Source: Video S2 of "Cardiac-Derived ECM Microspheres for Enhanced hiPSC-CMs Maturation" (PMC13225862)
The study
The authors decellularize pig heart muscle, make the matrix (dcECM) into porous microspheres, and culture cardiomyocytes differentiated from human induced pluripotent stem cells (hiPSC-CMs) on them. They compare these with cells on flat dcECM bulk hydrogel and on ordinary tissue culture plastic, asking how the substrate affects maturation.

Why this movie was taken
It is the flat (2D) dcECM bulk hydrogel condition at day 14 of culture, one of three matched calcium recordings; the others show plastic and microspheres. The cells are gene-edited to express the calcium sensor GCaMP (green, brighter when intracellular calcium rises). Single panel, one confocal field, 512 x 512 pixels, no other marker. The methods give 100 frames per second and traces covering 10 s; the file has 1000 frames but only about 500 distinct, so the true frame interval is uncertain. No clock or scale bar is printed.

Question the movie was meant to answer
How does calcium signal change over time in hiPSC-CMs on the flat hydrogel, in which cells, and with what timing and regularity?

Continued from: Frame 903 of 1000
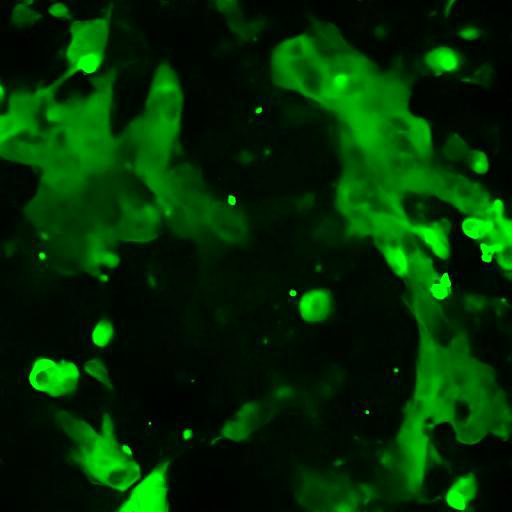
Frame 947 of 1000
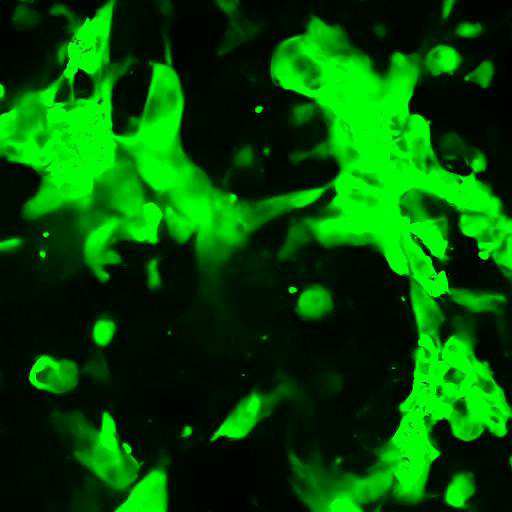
The cardiomyocyte network rested, then fired its thirteenth transient. Both islands, the lower right branch and the spindle cell stay diastolic-like through frame 941 and are all high by 945 to 947, so calcium climbs from rest to near its ceiling within about four frames after a long quiet phase. This onset, near 944, is about 82 frames after the twelfth, so a long interval again follows a short one in the probably spontaneous pacing.

A tapering process between the islands, nearly invisible at rest, lights up with them, marking a possible gap-junction route. At 945 the right island's lower core is above 90%, the left main body near 80%, and the process and the inner arm's tip below 50%. The left main body therefore rises before the process that should feed it, so another route, or slower release in the process, has to be considered.

The left rounded pair and its companions decay from their firing at 902, rest from about 918 to 937, and fire again at 940, about four frames before the network. Their phase slid into this position, so it is probably coincidence. The thin body fires near 906 and 942, and the corner cells near 913.

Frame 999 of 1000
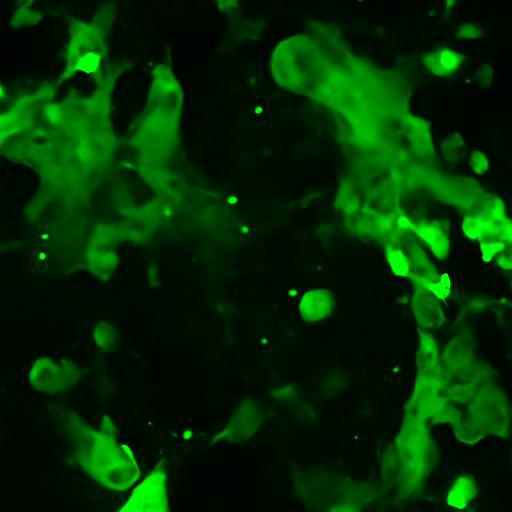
The cardiomyocyte network completed its thirteenth transient and returned to diastole. At frame 956 the left inner arm saturates while the right upper lobe, spindle cell and upper left main body are already falling, so the arm's late filling recurs, from late excitation or slower release. Both islands drop steeply between about 958 and 966 and are near rest by 973, probably through SERCA and sodium-calcium exchange. At 999, about 55 frames after onset, no fourteenth beat is overdue.

Thirteen onsets give a mean interval of about 77 frames, or about 78 beats per minute if the stated 100 frames per second applies, with single intervals between 69 and 86. The islands fire together every time, the right slightly ahead, fitting coupling and a probably spontaneous pacemaker.

The left rounded pair, small cell above and triangular cell fire at 972, while the network rests, completing 28 firings at about 35 frames each, more than twice as often as the network. The thin body happens to fire at the same moment, whereas the corner cells fire at about 949 and 983. These small groups are probably cardiomyocytes that pace themselves without electrical contact with the network.

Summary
The cardiomyocytes form two spread islands joined by thin processes, and they behave as one beating network. In each beat, calcium rises almost together in both islands, the processes, the lower right branch, the spindle cell and the small bodies between the islands. This fits coupled excitation, probably through gap junctions, followed by sarcoplasmic reticulum release. SERCA and sodium-calcium exchange probably then clear the calcium, and the network rests until a probably spontaneous pacemaker fires again. Each beat also tugs the large central round cell by about an eighth of its diameter toward the islands and lets it return within about 20 frames, so the network contracts against the soft gel.

The network fired thirteen times, with onsets near frames 16, 87, 155, 239, 312, 396, 467, 552, 634, 705, 790, 862 and 944, and no beat is missed. In the process between the islands, the bright phase lasts about 15 frames. The mean interval is about 77 frames (0.77 s, or 78 beats per minute, at the stated but uncertain 100 frames per second).

The spindle cell recovers first, the right upper lobe next, and the left island with its inner arm three to four frames after that lobe, on every beat.

Three small groups do not follow the network. The left rounded pair, the small cell above and a faint triangular cell between them fire together 28 times, every 35 frames or so. The thin body below the left island and the compact cells at the far corner keep similar but separate rhythms. Each firing is a fast rise and slower decay, and the rounded and thin cells keep nearly the same outline through it, so these are calcium transients. Fine outlines elsewhere reshuffle between successive frames at rest, which is image noise and not focus movement.

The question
The movie answers most of this. It clearly shows which cells take part and that the network fires as one: rest at frames 1, 749 and 999, upstroke at 241, and uneven recovery at 483. It also shows that the field holds at least four independent rhythms, one large and three small.

The network's rhythm is sustained without being strictly even. Intervals fall into a short set (69 to 74 frames) and a long set (82 to 86), six of each, mostly alternating after the second beat.

The right island's lower core rises first and the left main body follows within about a frame or two, most visibly at frames 155, 705, 789 and 861. Line-by-line scanning could account for only part of that delay, but the path between them is unresolved. Saturation hides peak size and distorts decay, and duplicate frames leave absolute times uncertain. This movie alone cannot show how the gel affects maturation; cells on plastic (Video S1) also beat together at uneven intervals.

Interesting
1. *Two beat intervals.* The pacemaker may alternate, or two sites may compete. Uneven frame export is unlikely, because the rounded group completes more of its own cycles in long network intervals (about 2.4) than in short ones (about 2.05). The clustering is clear; its cause is not. Simultaneous voltage recording over many more beats would test it.

2. *Late inner arm.* The arm's tip fills later than the left main body on all thirteen beats, by about one frame at the start of the rise and four near the top. The connecting process also lags the left main body, although it lies nearer the leading right island. This could be slower release in thin or late-excited cells, or excitation entering the left body by a route outside the imaged plane. Unsaturated line scans with a voltage dye, before and after cutting the processes, would separate these.

3. *Independent small groups.* They beat more than twice as fast as the network, with no fixed phase to it or to each other. They are probably self-pacing cardiomyocytes without gap-junction contact; smaller groups may run faster because they carry less electrical load, which is a guess. Dye transfer or connexin staining, and pacing the network to see whether they follow, would test this.

